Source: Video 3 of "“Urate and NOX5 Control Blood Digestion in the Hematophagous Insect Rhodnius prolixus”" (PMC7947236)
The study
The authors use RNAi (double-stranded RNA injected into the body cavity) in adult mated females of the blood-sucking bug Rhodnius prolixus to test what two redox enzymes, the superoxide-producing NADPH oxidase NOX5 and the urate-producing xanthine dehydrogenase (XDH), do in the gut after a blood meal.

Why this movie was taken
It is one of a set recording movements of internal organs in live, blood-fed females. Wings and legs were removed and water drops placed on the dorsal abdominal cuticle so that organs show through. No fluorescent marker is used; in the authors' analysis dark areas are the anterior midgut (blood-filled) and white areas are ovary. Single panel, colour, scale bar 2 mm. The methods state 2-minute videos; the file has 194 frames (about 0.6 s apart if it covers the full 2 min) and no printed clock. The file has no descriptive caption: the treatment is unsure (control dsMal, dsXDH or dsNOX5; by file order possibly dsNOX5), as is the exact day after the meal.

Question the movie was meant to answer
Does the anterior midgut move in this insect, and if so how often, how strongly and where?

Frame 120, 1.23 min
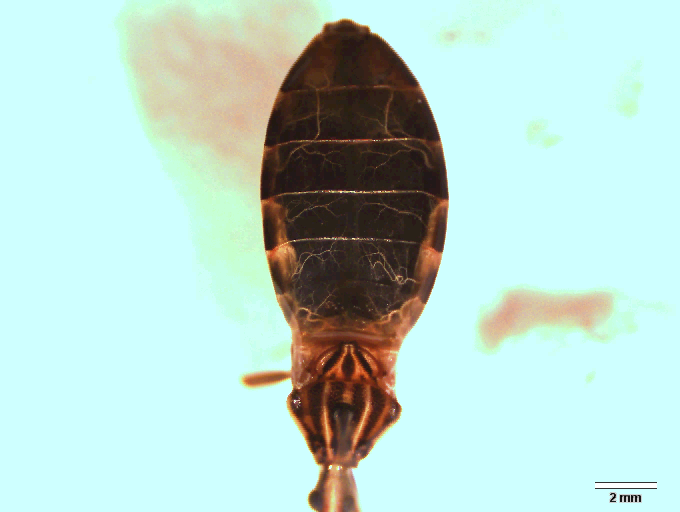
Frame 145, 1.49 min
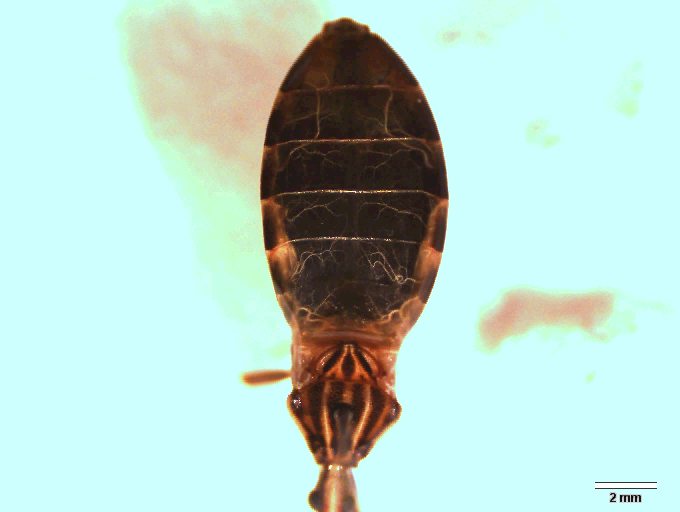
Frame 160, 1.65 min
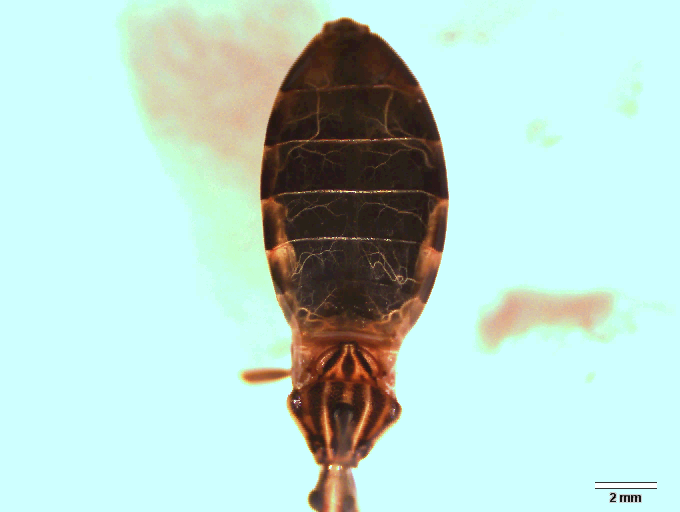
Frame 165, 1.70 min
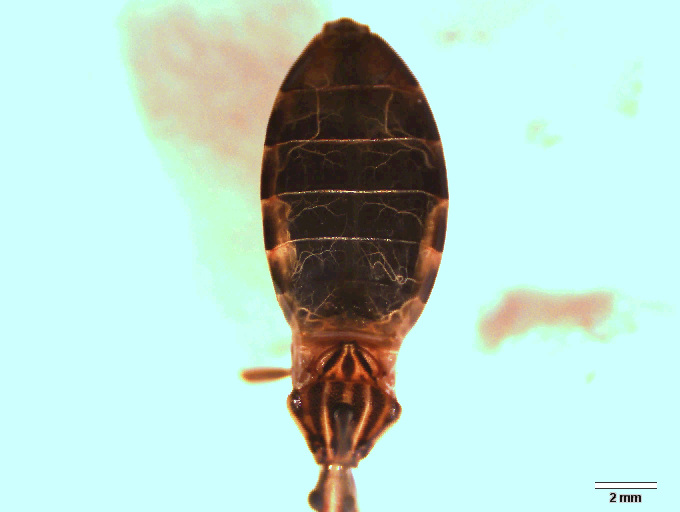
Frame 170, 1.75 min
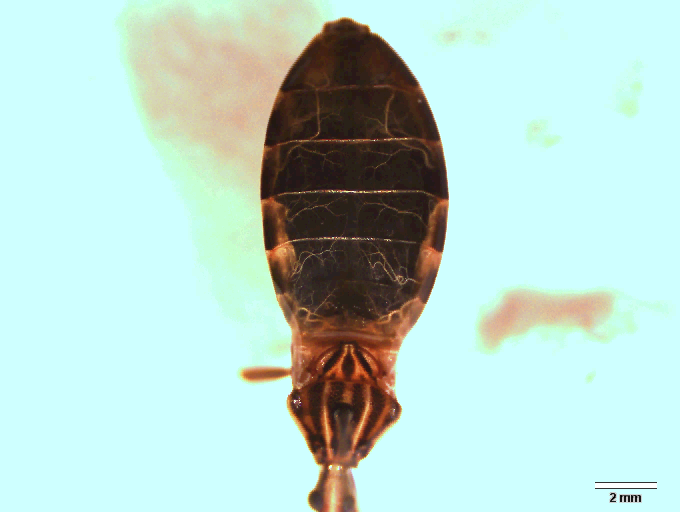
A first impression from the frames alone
Waves warm up: two that fade early, then three full waves of growing size. Seen: disturbances at about 1.24 and 1.38 min are under 0.1 mm and die within about a segment. The next three waves reach the rear segments with flank displacements of about 0.15, 0.2 and 0.3 mm. The longest rest is followed by the weakest events, the opposite of what simple recovery during rest predicts. Inference: the muscle or its drive facilitates with use, or a neural or hormonal signal (serotonin, for example) is rising, so that a propagation threshold is crossed. Only five events in one animal support the trend.

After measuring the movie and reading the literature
Growing gut waves on one flank only
In one blood-fed bug, two tiny left-sided twitches are followed by three full gut waves that grow on the left front flank, but the third wave is smaller on the right and all three are about equal at the rear, so the gut as a whole is not shown to warm up.

What cannot be tested comes first: this is one growing bout, three complete waves, in one of three filmed animals, without pacing, drug or nerve cut. No cause can be shown.

The left flank does what the first reader saw. After about 74 s of quiet the left gut boundary twitches inward at frames 121 and 135 and moves further at 147, 164 and 186. At the best row the strokes are 77, 44, 172, 222 and 289 µm, noise about 3 µm, relative to the cuticle. Both twitches (2 of 2) leave a trace behind on the full-wave time course and neither is detected at the rear. They do fade early. But the second is the smaller.

The inference that the gut warms up is not supported. On the right boundary the three full waves move about 64, 60 and 30 µm, falling where the left rises. At the rear they are about level: left 71, 75, 77, right 89, 81, 94 µm. In Video 2, 0 of 6 waves has a left-front precursor, and amplitude rises with order at 4 of 30 row-sides and falls at 5.

Some measurements go the other way. Left and right narrowing added together still rises, about 244, 285, 308 µm. The left middle grows as well as the left front. A trace at the detection limit lies ahead of both twitches, and a right-front blip precedes the second, though another blip at frame 108 is followed by none within ten frames. So the twitches may be failed waves, and a regional recruitment is not excluded; I give it 0.12.

My reading, about 60%, is short-range local contractions followed by complete waves of roughly similar strength, seen through a flank where side-to-side asymmetry exaggerates growth. It explains part of the left increase, not all. Ovary movement as the source of the twitches is not excluded.

The source paper plots this bout. Its Figure 2C dsXDH trace peaks within 1.5 s of all 3 full waves, the last tallest, and the other two traces match Videos 2 (6 of 6) and 1 (12 of 12). The animal is therefore very probably dsXDH, not dsNOX5 as file order suggested. The passages read treat frequency and altered pattern only; Figures 5 and 7 and supplement page 4 add no movement data. The nearest paper opened, PMC4405368, already separates complete crop waves from local contractions usual at segments II-III. What is left is the twitches before one bout and the unequal sides. A box on one flank can overstate growth; both flanks and the rear should be tracked over many bouts.

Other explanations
A. Facilitation or regional recruitment after rest, with failed waves first (first reader), about 20%. For: left stroke and summed narrowing rise over 3 waves; 2 of 2 twitches run on the full-wave time course and die. Against: right falls, rear level, twitch 2 smaller than twitch 1, no general trend in Video 2. With three waves, a rising order arises by chance 1 time in 6.
B. Rising serotonin or other hormone: a cause for A, under 5%, untested. Serotonin and allatotropin did not significantly change crop wave rate in PMC4405368; amplitude was not measured.
C. Tilt, drift or threshold artefact as sole cause, under 5%. The abdomen drifts and reverses (up to 1.8 px), but growth survives cuticle-relative, locally zeroed tracking at 3 of 3 thresholds.
D. Twitches come from ovary or fat body, not gut, about 10%. For: seen at the left pad edge, right edge still. Against: the trace behind follows full-wave timing. Not excluded.
The remainder is unassigned.

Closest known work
PMC4405368 (opened in passages) is the nearest known apart from the source. Same: Rhodnius crop waves watched through the dorsal cuticle, complete waves distinguished from local contractions usual at segments II-III. Differs: only rate was counted; no amplitude, order within a bout, side comparison or XDH silencing.
PMC7947236 (source, opened): plots this bout with a taller last wave.
LEFT AS NEW: the two twitches before this bout, and the unequal left and right stroke, in one animal.
Not opened, listing only: PMC3390896 (Rhodnius myoinhibiting peptides), PMC3969292 (honeybee serotonin). Montezano et al. 2018 was not found by search and not read.

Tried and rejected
Phase correlation of clear lines for lateral motion: jumps, used only for slow axial drift. Left boundary at y=215 locks onto the wrong edge (SD 119 µm); right boundary at y=240 jumps; cuticle edge at y=250 jumps: none used for claims on side-to-side growth, although the left mean over y 225-250 includes the y=250 row, whose cuticle trace jumps at the first two full waves' slow-drift check; y=225-235 alone gives about 180, 215, 271 µm, the same order. Video 1 flow amplitudes not used (body shaking). Twitches as left-only with no front activity: rejected as too strong. 'No trend anywhere in Video 2': rejected, row trends of both signs exist. Tilt as sole cause rejected. Searches for facilitation in insect gut found nothing closer. A check failed and was rerun as a check.

